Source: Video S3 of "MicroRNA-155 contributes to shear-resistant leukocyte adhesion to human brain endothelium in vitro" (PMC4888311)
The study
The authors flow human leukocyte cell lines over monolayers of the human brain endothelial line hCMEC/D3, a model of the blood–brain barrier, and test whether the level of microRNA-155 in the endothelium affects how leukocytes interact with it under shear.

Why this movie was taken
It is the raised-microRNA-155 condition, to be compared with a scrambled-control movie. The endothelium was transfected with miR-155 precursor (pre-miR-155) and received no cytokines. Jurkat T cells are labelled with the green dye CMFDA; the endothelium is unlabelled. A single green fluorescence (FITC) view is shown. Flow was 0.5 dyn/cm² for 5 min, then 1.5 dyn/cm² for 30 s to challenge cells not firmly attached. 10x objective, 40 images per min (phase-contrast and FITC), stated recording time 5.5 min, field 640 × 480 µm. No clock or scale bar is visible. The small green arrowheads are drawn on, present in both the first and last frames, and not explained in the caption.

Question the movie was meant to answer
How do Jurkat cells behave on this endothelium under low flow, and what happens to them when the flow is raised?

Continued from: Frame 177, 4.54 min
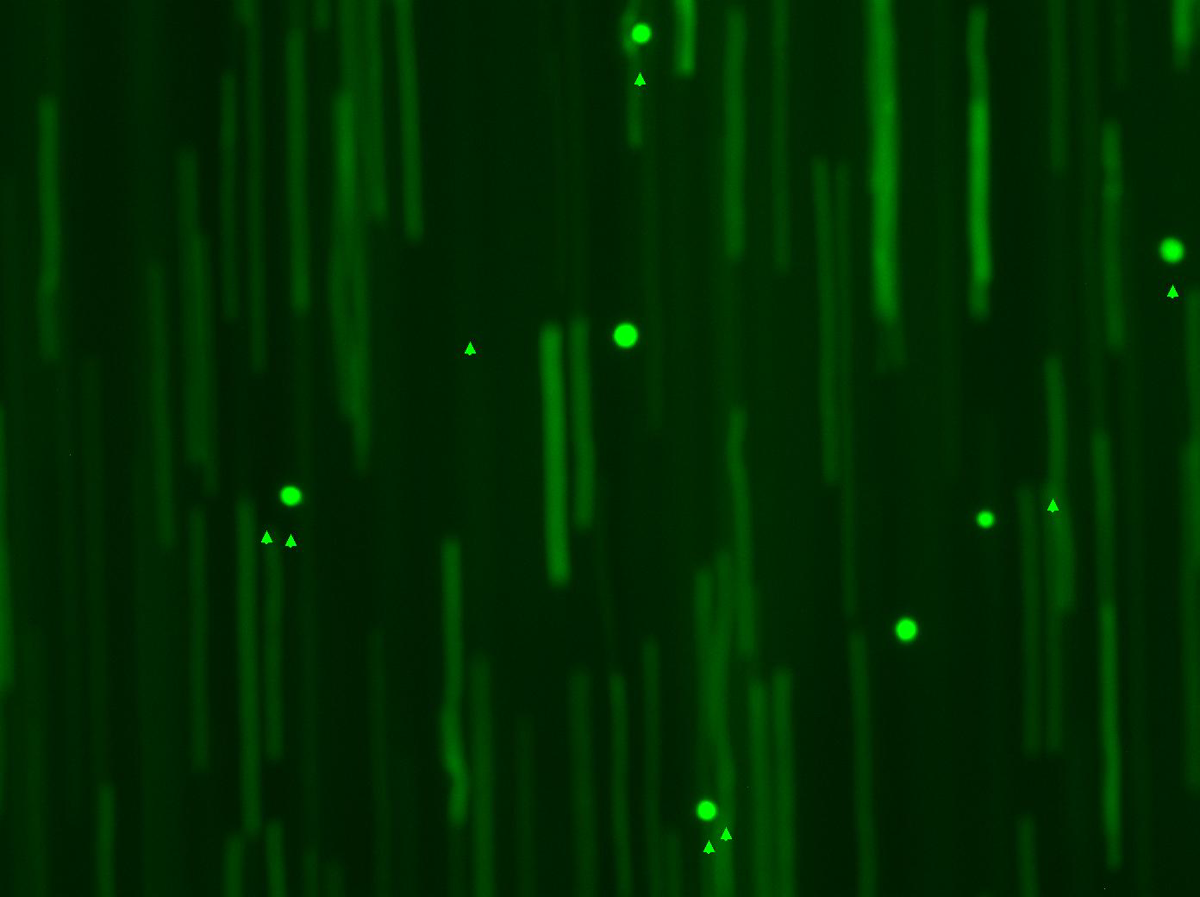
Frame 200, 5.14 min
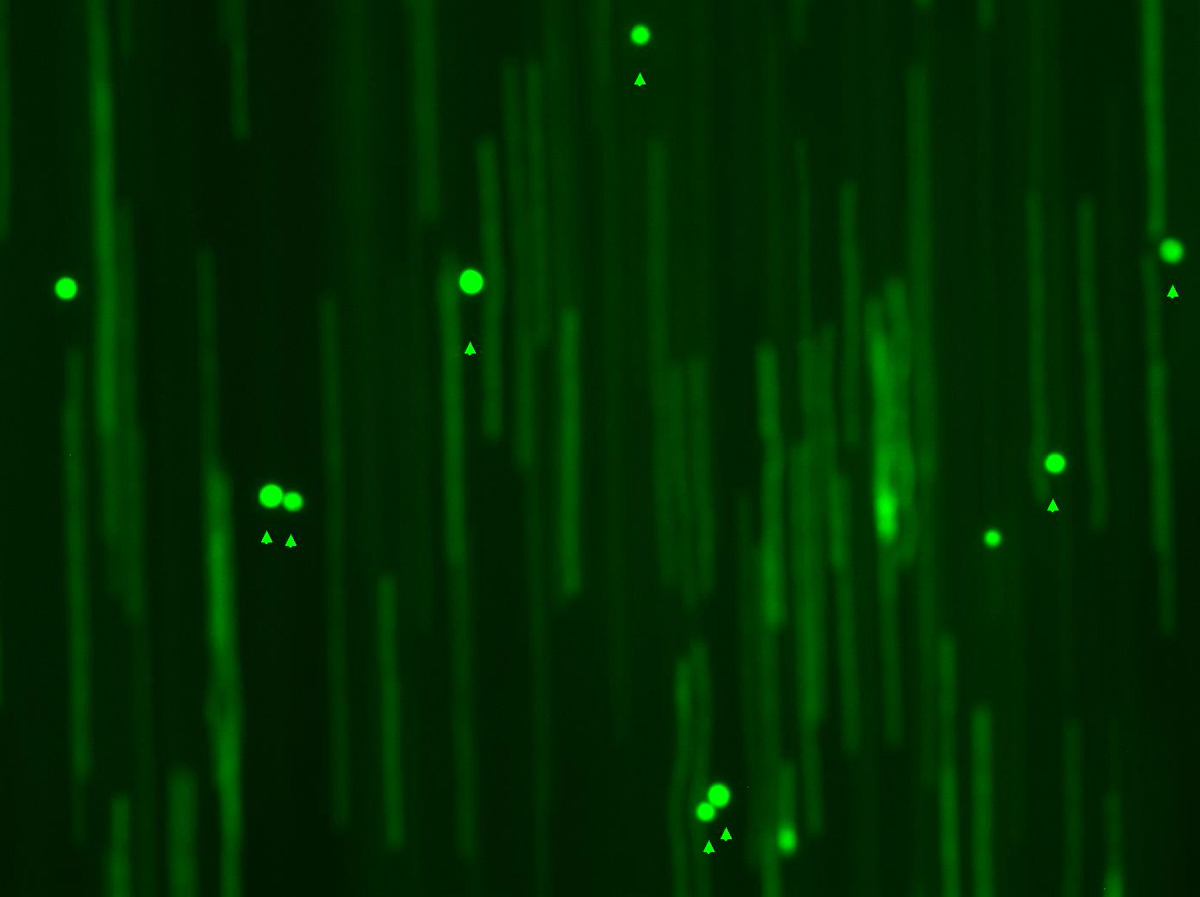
The miR-155-loaded endothelium is now gaining T cells faster than it loses them: seven bound Jurkat cells have become nine, and a tenth has just stopped near the lateral edge, unproven. That edge site had already held cells briefly at 4.85 and 5.04–5.06 min, so the same small patch keeps catching T cells and losing them.

One newcomer shows capture in stages. It braked from about 20 µm/s at 4.70 min to about 3 µm/s at 4.80 min, then hopped some 60 µm in 3 s, leaving a chain of bright spots within one exposure, and finally stopped by 4.91 min. Bonds probably failed and re-formed several times before integrins took the load. Two others lodged against held cells and stayed, while one beside the upstream cell was lost, so contact may help but does not ensure retention. Another cell crept about 40 µm from 4.70 min and was lost after 4.83 min.

The rolling cell of 4.54 min was gone in the next image. The central cell, held since 3.33 min, slipped about 7 µm and was gone by 4.78 min, so long-held bonds can still fail. The small cell crept another 10 µm.

Each arrowhead now has a bound cell just upstream, so they more likely mark lasting adhesion than brief captures. Median complete streaks remain about 130–160 µm long: raised flow is not yet evident.

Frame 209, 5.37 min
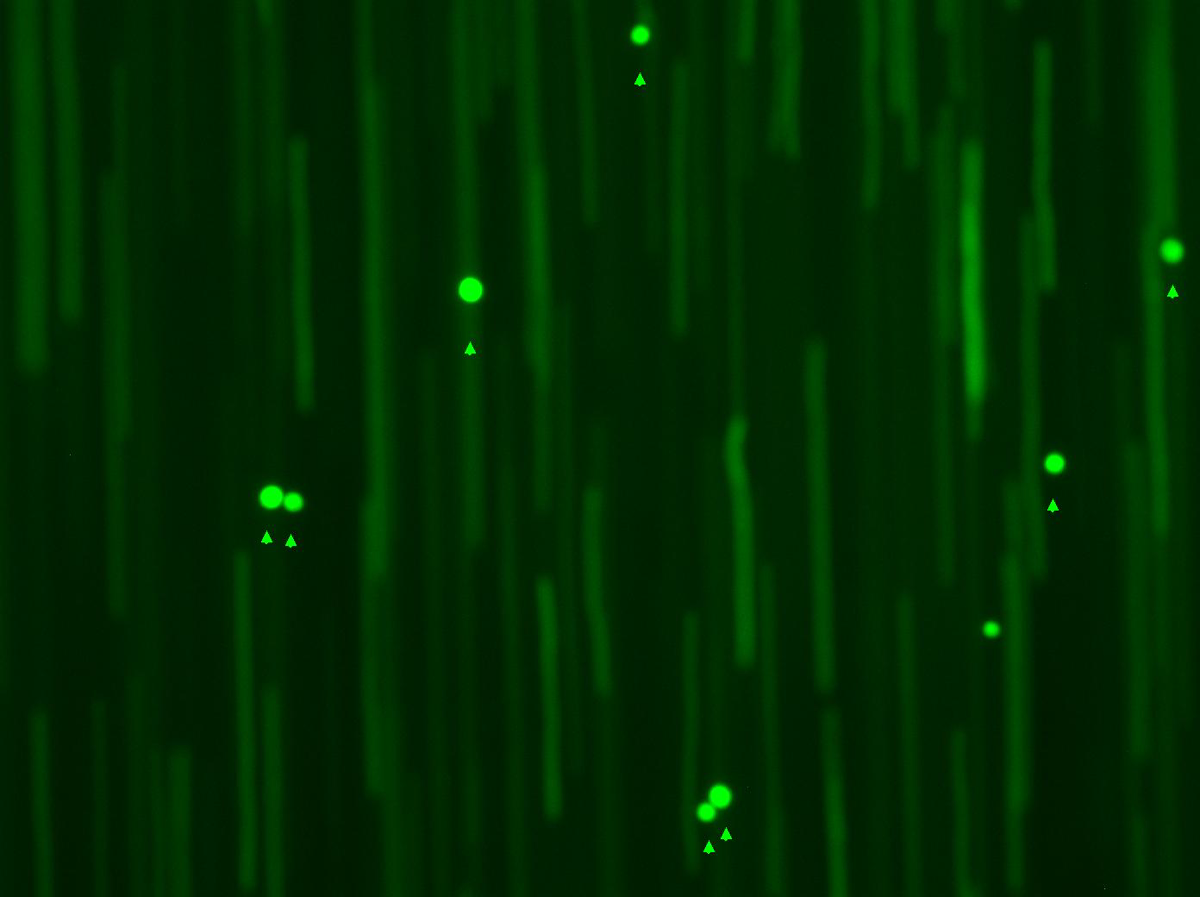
The miR-155-loaded endothelium is now separating firm from weak adhesion: all eight Jurkat cells beside arrowheads held, while the two unmarked cells lost their grip. The cell near the field's lateral edge stayed put only from 5.14 to 5.19 min, lay stretched about 47 µm downstream at 5.22 min, and was gone by 5.24 min, the latest of several failed stops at that site. The small creeping cell jumped about 40 µm between 5.22 and 5.27 min, then braked to about 2 µm/s or less. Its bonds probably failed together before new ones caught it, without integrins locking.

One marked cell slid about 4 µm but stayed, perhaps nudged by a passing cell whose bright streak reached its upstream side at 5.16 min. A newcomer rolled at about 20 µm/s between 5.29 and 5.32 min, then was lost, and brief stops below the downstream pair also failed.

Nine cells therefore remain, eight still and one creeping. Typical complete streaks remain about 110–150 µm, far short of a threefold increase, so these losses probably occurred at low shear.

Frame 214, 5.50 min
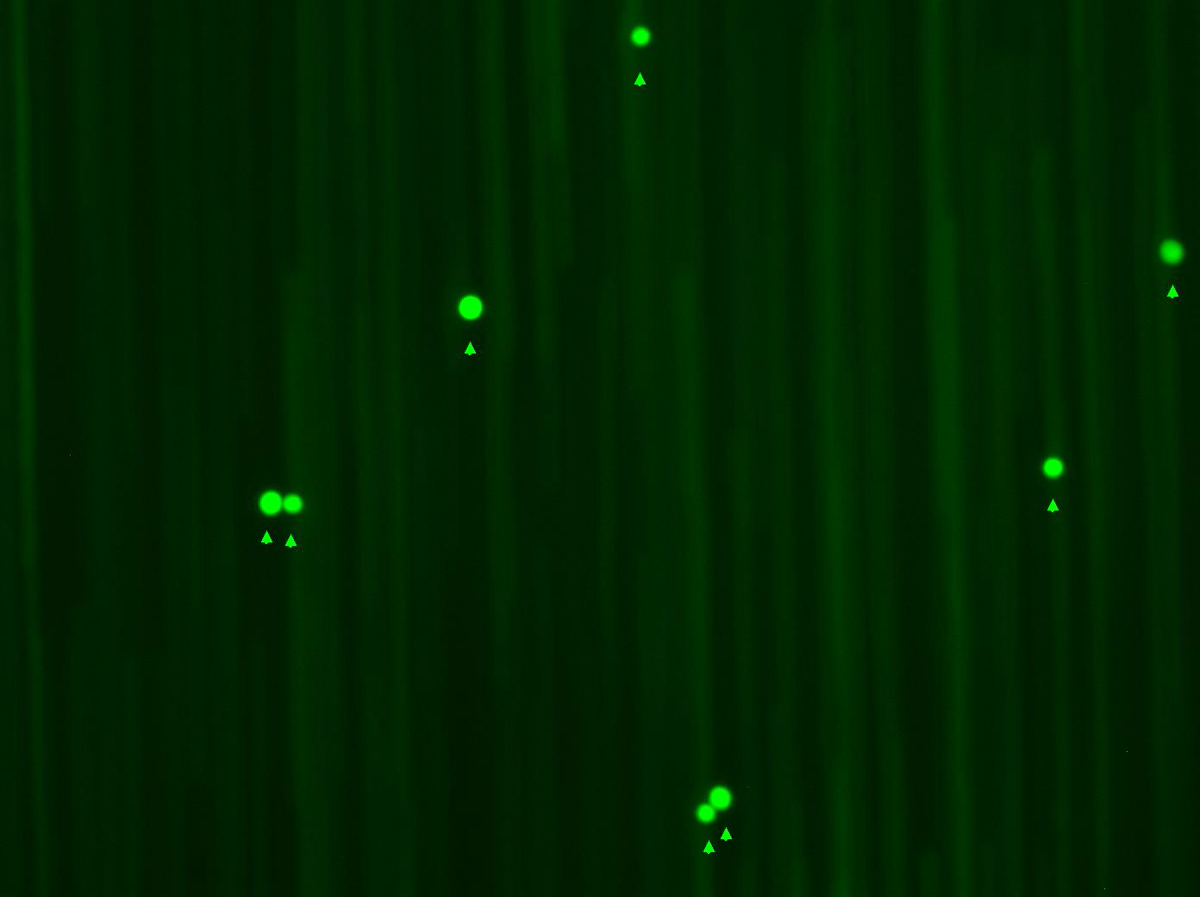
The flow challenge has now reached the Jurkat cells, and the miR-155-loaded endothelium holds eight of nine. At 5.42 min free cells left short comets, brightest at the downstream end, as if flow briefly stopped; these cells stood still because drag fell, not because they were captured. Streaks were beaded at 5.45 min, so flow was pulsing, as it also did at 4.29 min without dislodging an established cell. By 5.47 min they were smooth and back to their usual length of about 145 µm. At 5.50 min they were faint and mostly ran through the field, as expected if faster cells spread their CMFDA light farther.

The small creeping cell jumped about 19 µm as flow resumed, then vanished by 5.50 min, so its bonds failed as drag rose. Every marked cell stayed. The central marked cell slid about 9 µm, over half of it in the last step, and two others slipped 2–3 µm, mostly in that step, perhaps as bonds broke and re-formed; the rest moved about 1 µm or less. The arrowheads thus mark cells surviving the challenge so far.

This is only about the first 1.5 s of visibly raised flow, so sustained resistance is unproven, and only the control can attribute it to miR-155.

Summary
Brain endothelium captures T cells by forming bonds faster than flow breaks them; brief bonds tether or roll a cell, and integrin–ligand contacts probably hold it. On this pre-miR-155 monolayer, Jurkat cells were not visible until about 1.1 min, when they appeared as blurred streaks well above the surface. By 1.58 min more passed near the wall without stopping. The first lasting capture came at 2.25 min, and that cell stayed to the end. From 2.9 min contacts multiplied: some cells rolled at 2–20 µm/s, some stopped for one image, and some slipped, braked and held. Most passing cells escaped. Bound cells rose to seven by 4.54 min and nine by 5.14 min, with a tenth stopping only for seconds, and stood at nine at 5.37 min, still at low flow. Flow paused at 5.42 min, was back to its low rate at 5.47 min and visibly faster at 5.50 min. One creeping cell was lost; all eight cells beside arrowheads stayed, including two touching pairs.

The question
Under low flow, this endothelium captures Jurkat cells inefficiently but cumulatively: most pass, roll or pause briefly, while a few stay bound (2.25–5.37 min). When flow rose, eight of nine bound cells remained and the weakly held creeping cell detached (5.42–5.50 min).

The movie answers the low-flow part clearly and the challenge only partly. Streak length stayed at low-flow values until 5.47 min, so the losses at 4.8–5.3 min happened at low flow, and only about 1.5 s of the stated 30 s of raised flow is seen. The scrambled, unstimulated control movie shows the same pause and step. It received a similar traffic of near-wall cells (about 25 against 29 streaks per image), yet gave about half as many brief stops and ended with four bound cells against eight. Other cells slipped off it around the pause and step. Capture therefore does not need added miR-155, but was about twice as frequent with it. This is one field per condition, so the difference is suggestive only. A scrambled control given cytokines held more than fifty cells, so this effect is modest beside inflammation. The molecules are not visible here.

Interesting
1. T cells stopped again and again at the same few sites. One patch near the lateral edge briefly held cells at 1.91, 3.85, 3.92, 4.85, 5.04 and 5.14 min, and the site by the upstream arrowhead lost several cells before one stayed from 4.29 min. Such repeats were several times more frequent than shuffled positions predict, and also occurred in the scrambled control. The endothelium probably has adhesive patches, or raised cells that intercept near-wall traffic. The clustering is well supported; its cause is a guess. Test: map stops against ICAM-1/VCAM-1 staining and phase-contrast cell outlines.

2. Holding time did not guarantee stability: a cell held since 3.33 min was lost by 4.78 min, and the small creeping cell never locked. T cells probably differ in integrin engagement, or the endothelium in local ligand. In related work with these two cell lines, the extra adhesion evoked by inflammatory vesicles, which also raised miR-155, was reduced by blocking VCAM1 but not ICAM1 alone [PMC8472224]. Test: block LFA-1 or VLA-4 separately, with faster imaging and an integrin-activation reporter.

3. During the flow disturbance, one marked cell slid about 9 µm yet stayed, while others moved 0–3 µm. It was the newest of the eight, caught only at 5.04 min, so bonds may strengthen with age. Confidence is low, from one cell. Test: apply calibrated shear steps at set times after capture.

